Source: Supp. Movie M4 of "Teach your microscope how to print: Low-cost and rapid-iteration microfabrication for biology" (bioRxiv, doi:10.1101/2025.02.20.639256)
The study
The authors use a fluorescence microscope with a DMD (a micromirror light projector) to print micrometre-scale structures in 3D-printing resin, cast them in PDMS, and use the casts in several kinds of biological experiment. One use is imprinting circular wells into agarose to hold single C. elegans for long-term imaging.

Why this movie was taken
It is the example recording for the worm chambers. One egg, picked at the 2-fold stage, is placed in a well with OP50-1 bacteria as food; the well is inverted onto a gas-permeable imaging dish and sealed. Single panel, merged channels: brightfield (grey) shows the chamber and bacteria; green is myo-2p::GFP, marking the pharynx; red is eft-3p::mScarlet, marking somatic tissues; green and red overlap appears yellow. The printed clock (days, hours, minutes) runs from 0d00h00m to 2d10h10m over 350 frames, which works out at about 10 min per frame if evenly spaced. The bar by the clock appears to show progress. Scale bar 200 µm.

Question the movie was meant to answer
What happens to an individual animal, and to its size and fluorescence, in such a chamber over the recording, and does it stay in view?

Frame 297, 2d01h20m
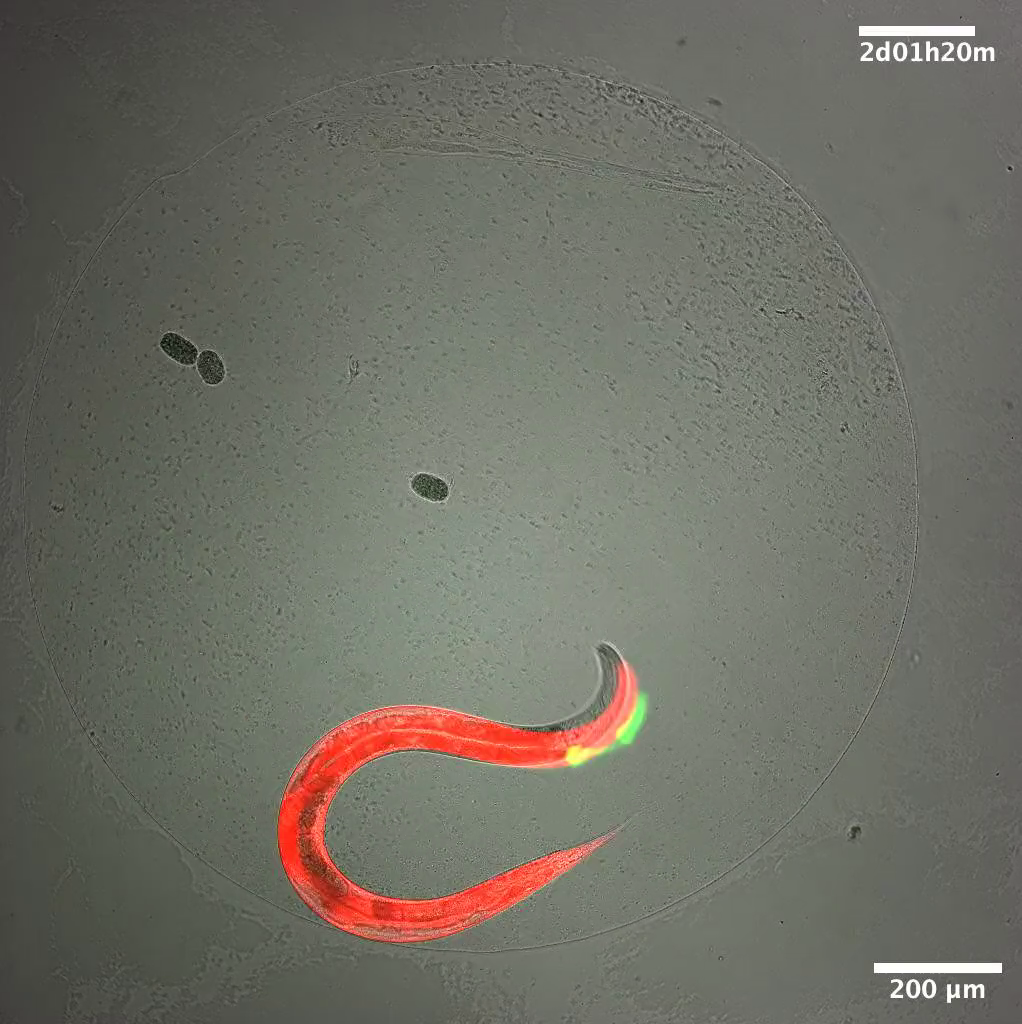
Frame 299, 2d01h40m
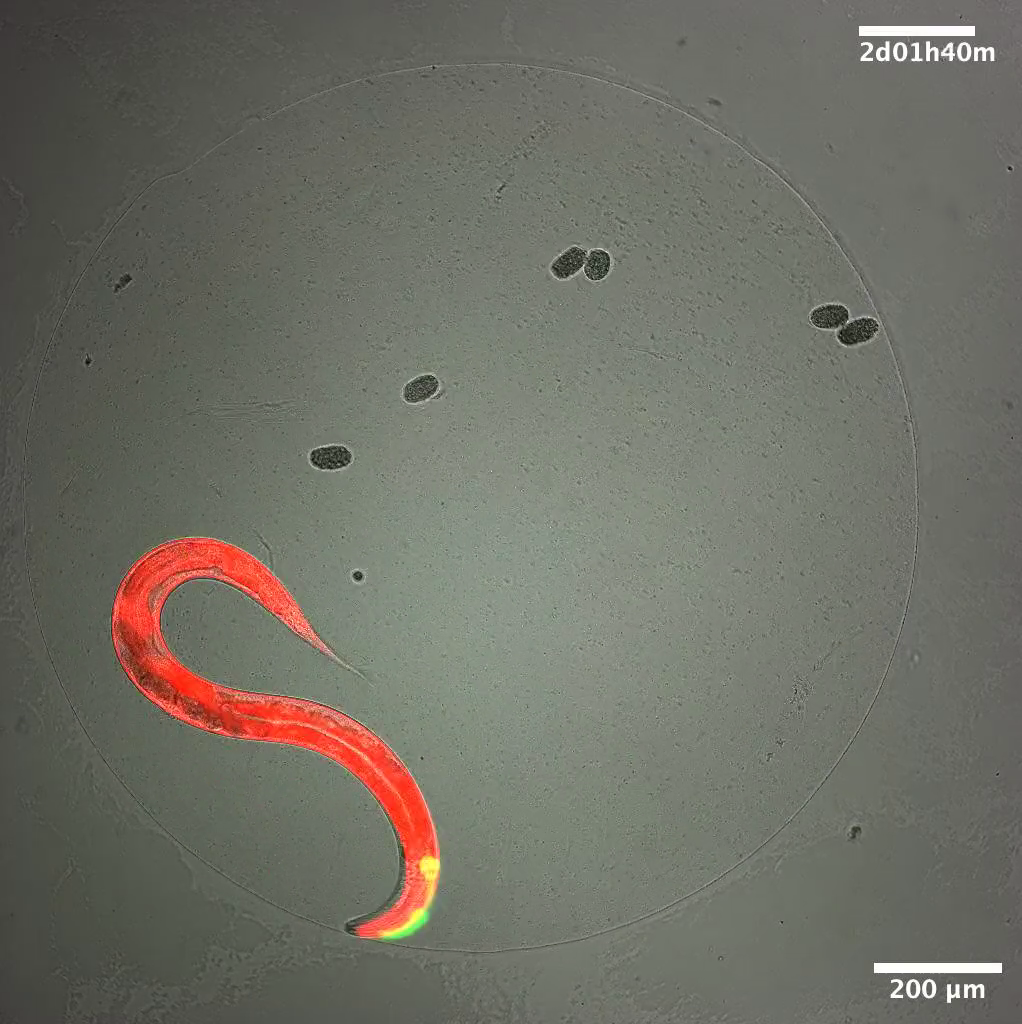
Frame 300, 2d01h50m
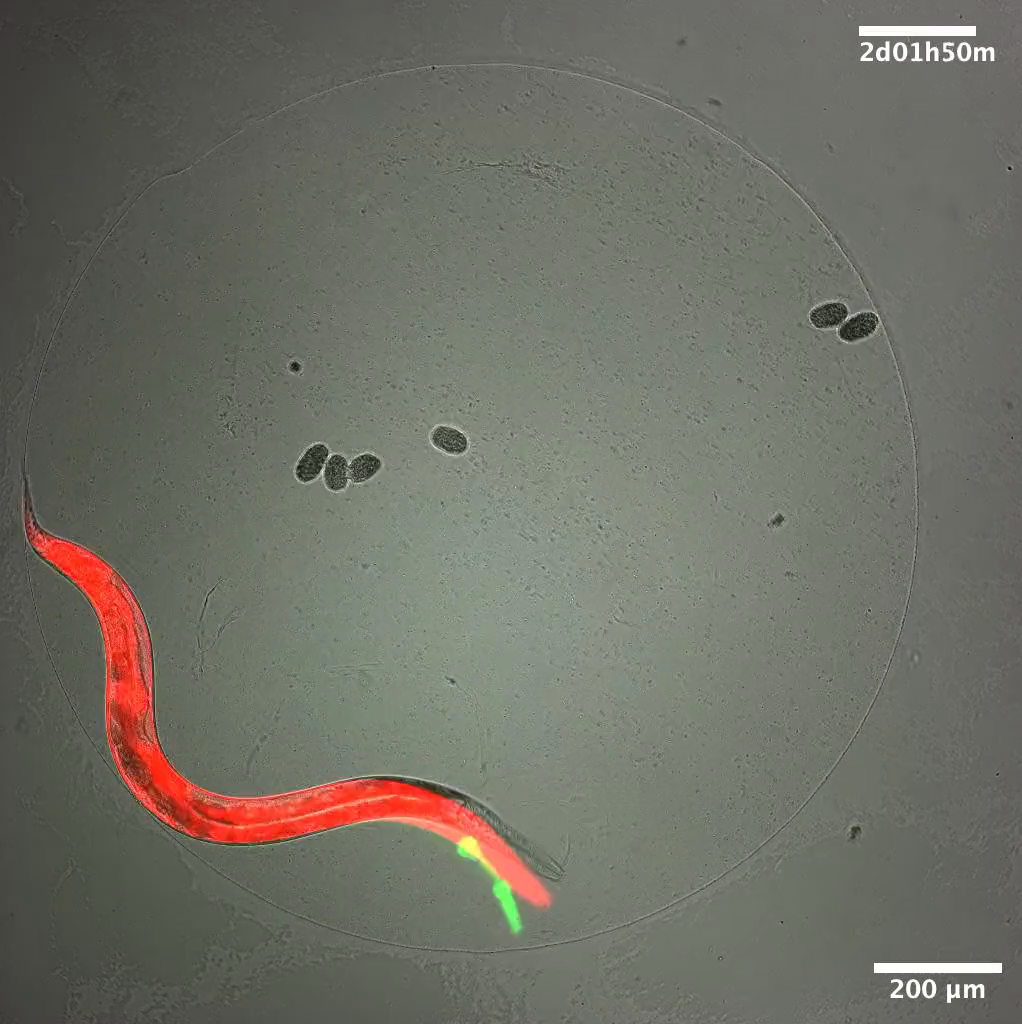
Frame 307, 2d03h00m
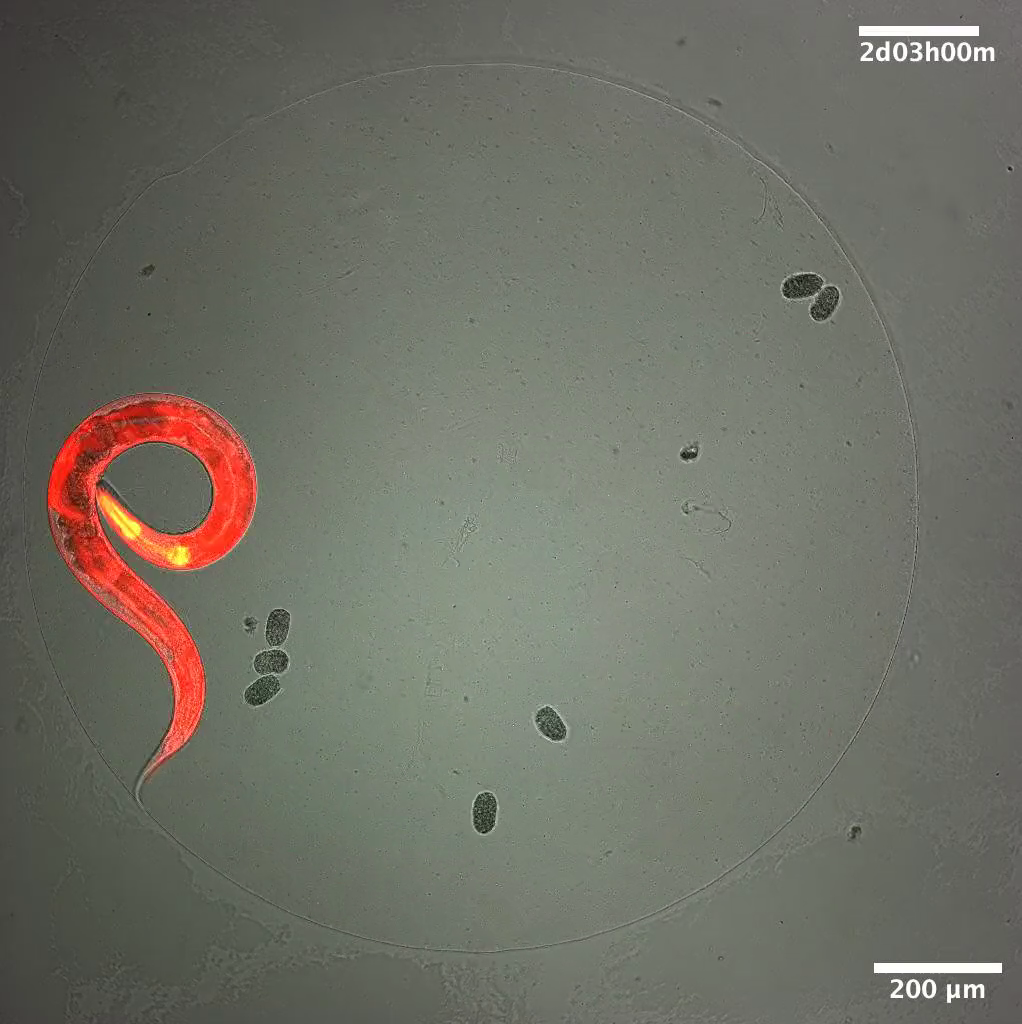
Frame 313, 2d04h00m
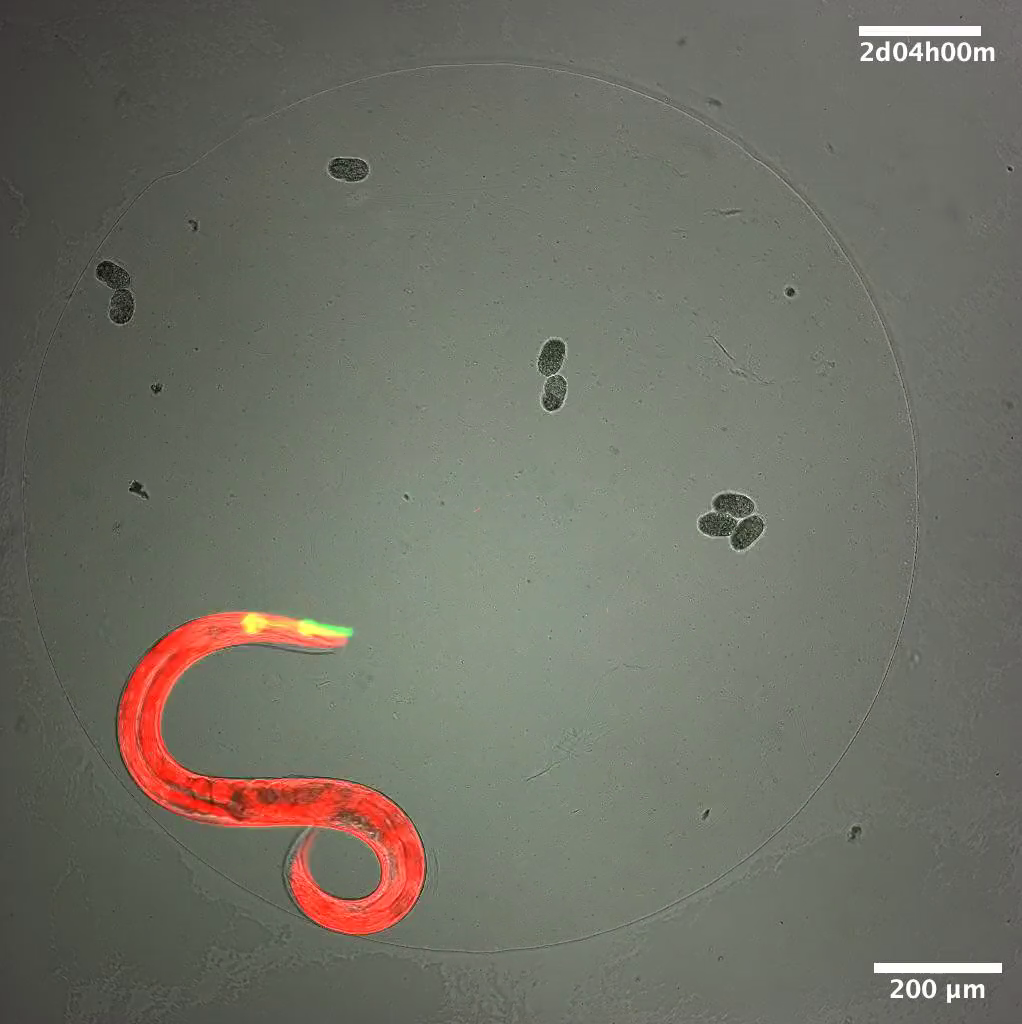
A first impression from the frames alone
A second laying burst comes hours after food is gone, then release stops for over four hours with a full uterus. Frames and notes: six eggs by 2d01h30m, about one per hour to eight, about 14 by 2d05h50m, then no clear gain to 2d10h10m. Rounded dark gaps, probably embryos, still fill the mid-body at the end. OP50-1 is nearly gone by 2d01h40m, so the second burst falls in near-starvation. Known: worms retain eggs without food (PMC12002139), and accumulated eggs can promote the active laying state (PMC5142809). Inference: a filling uterus may briefly have overridden food-loss inhibition, and deeper starvation or sealed-well gas then blocked it. Two opposing controls changing dominance over hours is worth testing, though this is one animal with 10 min sampling.

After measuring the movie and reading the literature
Worm stops laying after its food runs out
In one sealed well, one young worm laid 14 eggs over about six hours as its bacteria ran out and then none for the last 4 h 20 min, which fits the known habit of starved worms to hold their eggs, although the cause was not tested.

The tests that would settle the cause, a fed or refed well of the same age, a gas control and direct counts of uterine embryos, cannot be made on this recording. What follows is one worm in one well.

The first laid egg is seen at 2d00h10m. The count is six by 2d01h30m, rises one at a time to nine at 2d04h50m, and reaches twelve at 2d05h30m and fourteen at 2d05h50m. In the next 26 of 26 frames no egg is added; at the end twelve eggs and two larvae account for all fourteen. Segmented egg area shows the same plateau. One misshapen egg-sized object at f322 is left out. The first reader's counts are correct.

Two bursts is only partly right. New eggs appear every 20 to 80 minutes throughout, so no silence was broken; the last clutches were simply larger, and clustered laying is normal (abstract only). The stop is unlikely at the earlier pace (P about 0.003, or 0.014 conditionally), though this was tested after seeing it.

Bacterial texture declines through the first eggs and is near its floor by about 2d03h30m. Six eggs therefore came with sparse food, and the last five about two hours after the lawn was nearly gone. The worm moves further between frames as food disappears, then less early in the stop, then more again.

Did embryos build up? The red-negative mid-body area roughly doubles after laying ends (P = 0.002), and rounded outlines are visible. But the same measure does not fall significantly when eggs are laid (P = 0.28 for the last five), and it may include germline or dimming tissue. Some embryos very probably remain inside; accumulation is not shown.

The best explanation, at about 70%, is familiar biology: worms off food stop releasing eggs and retain embryos (PMC12002139; PMC3229504). The lag after the lawn vanished counts somewhat against it, because acute removal acts within two hours; leftover bacteria could account for it. A uterus overriding food loss has precedent with osmotic stress (PMC12633729) and egg accumulation (PMC5142809), but uterine content shows no significant rise before the last clutches. Gas, osmotic stress or reduced ovulation remain possible.

The source paper mentions egg laying only as the end of the life cycle. Its Fig. 5E volumes level off near 50 h in all four worms, unexplained. No other movie contains a worm.

Verdict: counts and stop confirmed in 1 of 1 worm; mechanism untested; closest reading already known.

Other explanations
Not mutually exclusive.

1. A filling uterus briefly overrode food-loss inhibition (about 10%). For: accumulated eggs promote the active state; osmotically inhibited worms resume at about 2.5 h with more eggs. Against: no laying gap over 80 min; dark area before the last clutches shows only a weak, non-significant rise (f299-321 Spearman 0.25-0.39, P = 0.08-0.28), and that proxy is itself unvalidated.

2. CO2, low oxygen or osmotic change in the sealed well as the main cause of the stop (about 15%). For: each is a reported inhibitor; the dish is sealed; displacement dips at f325-342. Against: gas-permeable base, body length stable near 1.25 mm, displacement recovers, two eggs hatch. Gas and osmolarity were not measured.

3. Damage, a jammed vulva or light exposure (about 5%). For: the misshapen object appears at f322, two frames before the last egg, so a faulty egg is possible. Against: two normal eggs follow it.

4. Ovulation ceased, so few eggs were ready (about 10%). For: uterine numbers were not counted. Against: rounded bodies remain inside.

5. Dark area is partly germline, thinning intestine or dimming red signal rather than embryos (about 40% for a substantial part). For: eft-3p labels soma, the reference signal falls from 181 to 157-165, and the proxy fails its positive control. Against: rounded outlines.

6. Miscount (below 3%): counts agree in many frames and at the end (12 + 2).

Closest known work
Nearest: PMC12002139 (opened, passages): wild-type laying is severely inhibited over 2 h without food and eggs are retained. Same: food gates release. Differs: abrupt removal in older adults; here food ran down gradually at adult onset. What is left as new: only the 2-3 h lag under gradual depletion, in one uncontrolled animal.
- PMC3229504 (opened, passages): starved L4 worms become adults, make embryos, lay none and bag.
- PMC12633729 (opened, passages; preprint PMC11722301 search only): laying stops in hyperosmotic medium and resumes at about 2.5 h as eggs accumulate. Same: proposed override by egg accumulation. Differs: stop-then-resume, different stimulus.
- PMC5142809 (opened, passages): egg accumulation promotes the active state independently of HSN; notes food and CO2 effects.
- PMC10987095 (opened, passages): first egg after about 5-10 eggs in utero; stressors cause retention.
- PMC2887794 (not opened, abstract in search): laying is normally clustered.

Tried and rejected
- Dark mid-body area as an embryo gauge: rises after the stop but does not fall significantly when eggs are laid, so it is not used as proof of accumulation.
- Fixed red threshold: unstable, many near-zero frames; replaced by a relative one.
- Automated egg count fails before f297 and includes debris; manual counts are primary.
- Straightening fails in self-touching frames f307 and f313, removed by length.
- True two-burst pattern: no long silence between laying frames.
- An earlier draft put the food floor at 2d02h40m-03h20m; median texture is still 3.3 then and 2.4 in f310-317, so the floor is now put at about 2d03h30m or later.

